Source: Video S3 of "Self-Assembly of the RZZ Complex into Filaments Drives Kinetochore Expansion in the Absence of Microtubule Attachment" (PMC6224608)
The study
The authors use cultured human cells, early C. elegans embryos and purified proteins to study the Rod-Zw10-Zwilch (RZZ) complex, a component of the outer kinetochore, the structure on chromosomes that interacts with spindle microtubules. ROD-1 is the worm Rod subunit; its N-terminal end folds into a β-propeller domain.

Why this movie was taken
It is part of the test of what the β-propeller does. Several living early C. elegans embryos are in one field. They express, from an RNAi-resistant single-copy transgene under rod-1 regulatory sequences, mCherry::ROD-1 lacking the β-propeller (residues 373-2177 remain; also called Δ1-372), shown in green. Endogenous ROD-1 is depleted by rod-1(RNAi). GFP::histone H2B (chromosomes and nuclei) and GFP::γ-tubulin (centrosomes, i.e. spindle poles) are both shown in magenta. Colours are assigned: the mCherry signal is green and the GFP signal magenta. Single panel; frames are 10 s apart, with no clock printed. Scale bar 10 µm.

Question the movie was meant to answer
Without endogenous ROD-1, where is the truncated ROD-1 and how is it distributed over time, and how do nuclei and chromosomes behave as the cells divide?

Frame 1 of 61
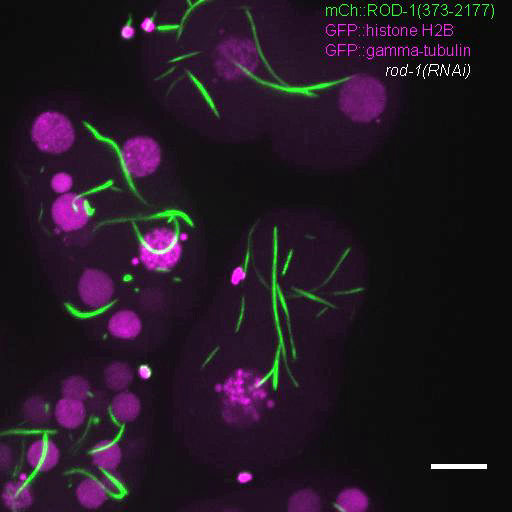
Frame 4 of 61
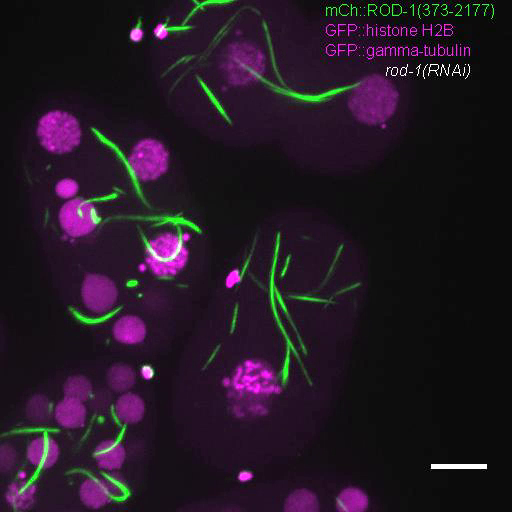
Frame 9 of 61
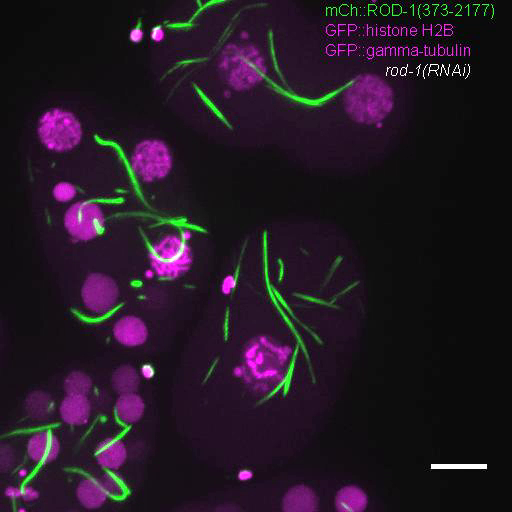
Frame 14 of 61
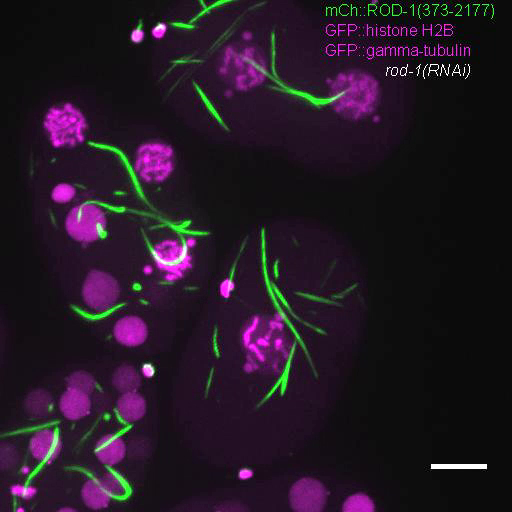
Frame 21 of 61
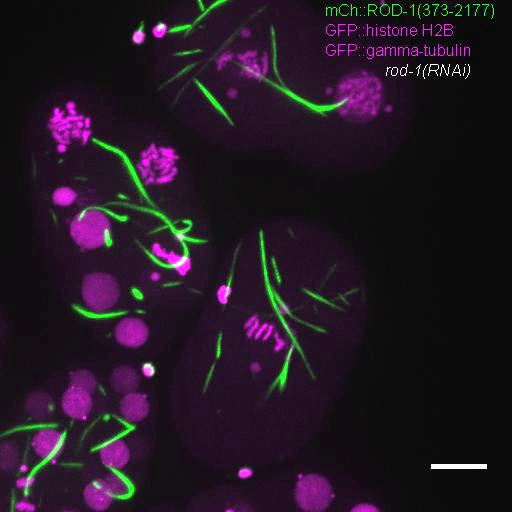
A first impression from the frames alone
ROD-1 filaments are tethered at polar bodies and travel with them. In the zygote one filament end meets the polar body from the start. When that body moves several micrometres toward the furrow (about frames 49-59), the filament end follows close behind. A second, very thin arc, clearest at frames 35-57, runs from near the polar body toward the anterior centrosome. In the two-cell embryo a filament also projects from a ROD-1-positive polar body, and filaments crowd around that body as it moves inward at frames 53-61. Inference: some filaments may have formed in meiosis and remained anchored in the cortex or in the old polar-body connection. That would add a specific tether to the meiotic-origin idea in the summary. Shared cortical flow could also carry both.

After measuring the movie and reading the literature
Filaments touch polar bodies, then part company
Protein filaments lie beside the small cells cast off by the egg (polar bodies) and sometimes drift with them, but in 2 of 2 moving polar bodies a gap of 2-4 micrometres opened, so a lasting tether is not supported, while a weak or passing attachment was not tested.

First, the limits. Whether a polar body physically holds a filament needs a laser cut, depth information or a cortical marker; none is available, and this is one movie with two moving polar bodies.

ROD-1 lacking its β-propeller packs into long filaments throughout the young worm embryo. The first reader thought some were leashed to polar bodies, the small cells cast off in meiosis.

Part of this is visible. In the zygote one filament lies against the polar body in projection from frame 1 to about 49 (gap 0-0.5 µm). When the body moves about 6 µm toward the furrow in frames 49-57, this filament moves 5.6 µm the same way, while 0 of 3 other tracked filaments do. That speaks for some local coupling.

A lasting leash does not fit. In 2 of 2 moving polar bodies the gap opened. In the zygote it reached 2.3-3.5 µm, and the faint bridge was broken from about frame 55, although an equally faint arc elsewhere was still detected. In the two-cell embryo the body swung about 5 µm down and back and the neighbouring rod did not follow, leaving 3-4 µm. Against this reading, that rod probably met the body again at frames 53-57, and in the zygote the filament partly caught up after frame 57. The thin arc is present before the centrosome arrives and passes beyond it, so it is not a link from polar body to spindle pole.

Early co-movement needs no contact: in frames 1-25, 3 of 3 non-touching rods also moved toward the posterior. Contact in projection is easy, since a polar-body-sized disc would meet a filament over roughly 29-48% of the anterior zygote, though this does not explain eight minutes of persistence. I favour proximity plus shared movement (about 70%), weak or passing adhesion next (about 25%), a durable tether last (about 5%). Flow as the carrier is inferred; furrow-directed and rotational flows are described for this division.

One nearly stationary outer polar body keeps a green stub, but as it hardly moves it tests nothing. A body bright in mCherry also appears in the filament-free control.

The nearest paper is the source itself. It shows the filaments already in oocytes and meiosis I and reports 'no evidence of directed movement'. I found no mention of polar bodies in it. What is left as new is only a minutes-long contact that ends. The other two movies cannot test it.

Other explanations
1. Weak or transient adhesion, or F1 lodged in the cortex beside the PB, pulled apart at cytokinesis: FOR, long contact, thin bridge to about frame 54, 5.6 of 6.1 µm co-movement not shared by 3 others, re-contact in the two-cell embryo; AGAINST, bridge lost, rod ignores the two-cell excursion. About 25%.
2. Durable meiotic tether (first reader): FOR, filaments pre-date the end of meiosis (Fig 5D, 5G, S5G), a stub stays on 1 outer body, re-contact; AGAINST, gaps of 2-4 µm in 2 of 2 moving bodies with no visible link. A link too thin to see is not excluded. About 5%.
3. Optical overlap at different depths: FOR, projection, F1 extends past the body; AGAINST, about 8 min of persistence. Not separable from real contact without z data; included in the leading reading.
4. mCherry signal in polar bodies as a sign of filament attachment: AGAINST, Fig 5B control shows a body bright in both channels in a field without filaments; trapped protein, autofluorescence or bleed-through would do.
5. Arc as a PB-centrosome link: AGAINST, it pre-dates the centrosome's arrival and continues beyond it.

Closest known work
Nearest opened: PMC6224608 (source; passages, Fig 5, Fig S5). Same filaments, present from the oocyte on, no directed movement. Left as new: only that some lie against polar bodies for minutes and then separate, in one movie.
PMC13245919 (passages opened; correction PMC13742075 opened): natural linear elements with outer-kinetochore proteins lie in the oocyte cortex, stay relatively stationary during streaming, and disappear by mid-anaphase I; not this mutant, no polar-body tether in the passages read.
PMC6803361 (passages opened): furrow-directed and rotational cortical flow in the dividing zygote; a possible carrier. No polar-body tracking in the passages read.
PMC7394549 (opened for a search, no polar-body match; abstract): chiral flows in early AB divisions, a candidate for the two-cell movement.
PMC2323969 (passages opened): normal anterior extrusion of polar bodies; no filaments.
PMC7760350 (abstract only): ascidian first polar body tethered via the second; other structure, other animal.

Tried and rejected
Not runnable here: laser cutting, z-resolved contact, cortical-flow marker, filming from meiosis.
Step correlation, PB-F1 vs PB-F2: frames 1-27, 0.30/0.15 vs 0.16/0.19 (PB-small upper rod 0.48/0.06); 1-46, 0.63/0.53 vs 0.45/0.25; 46-61, 0.44/0.39 vs 0.04/0.37. Mostly favours F1; noisy because filaments bend.
After frame 49 'F2' and 'F3late small' are the same object, so late F2 values are not independent; F2's identity through frames 30-47 rests on a small end-on spot.
First two-cell tracker stalled and was redone; the frame 1 coordinate is still the seed.
Early arc intensities (frames 5-32) are contaminated by neighbours and unused.
The chance-contact estimate uses a hand-drawn ellipse.
Changed on re-check: my first report called the late two-cell contacts largely different; a check suggests the same short rod returns, so the durable and weak attachment rivals were raised.

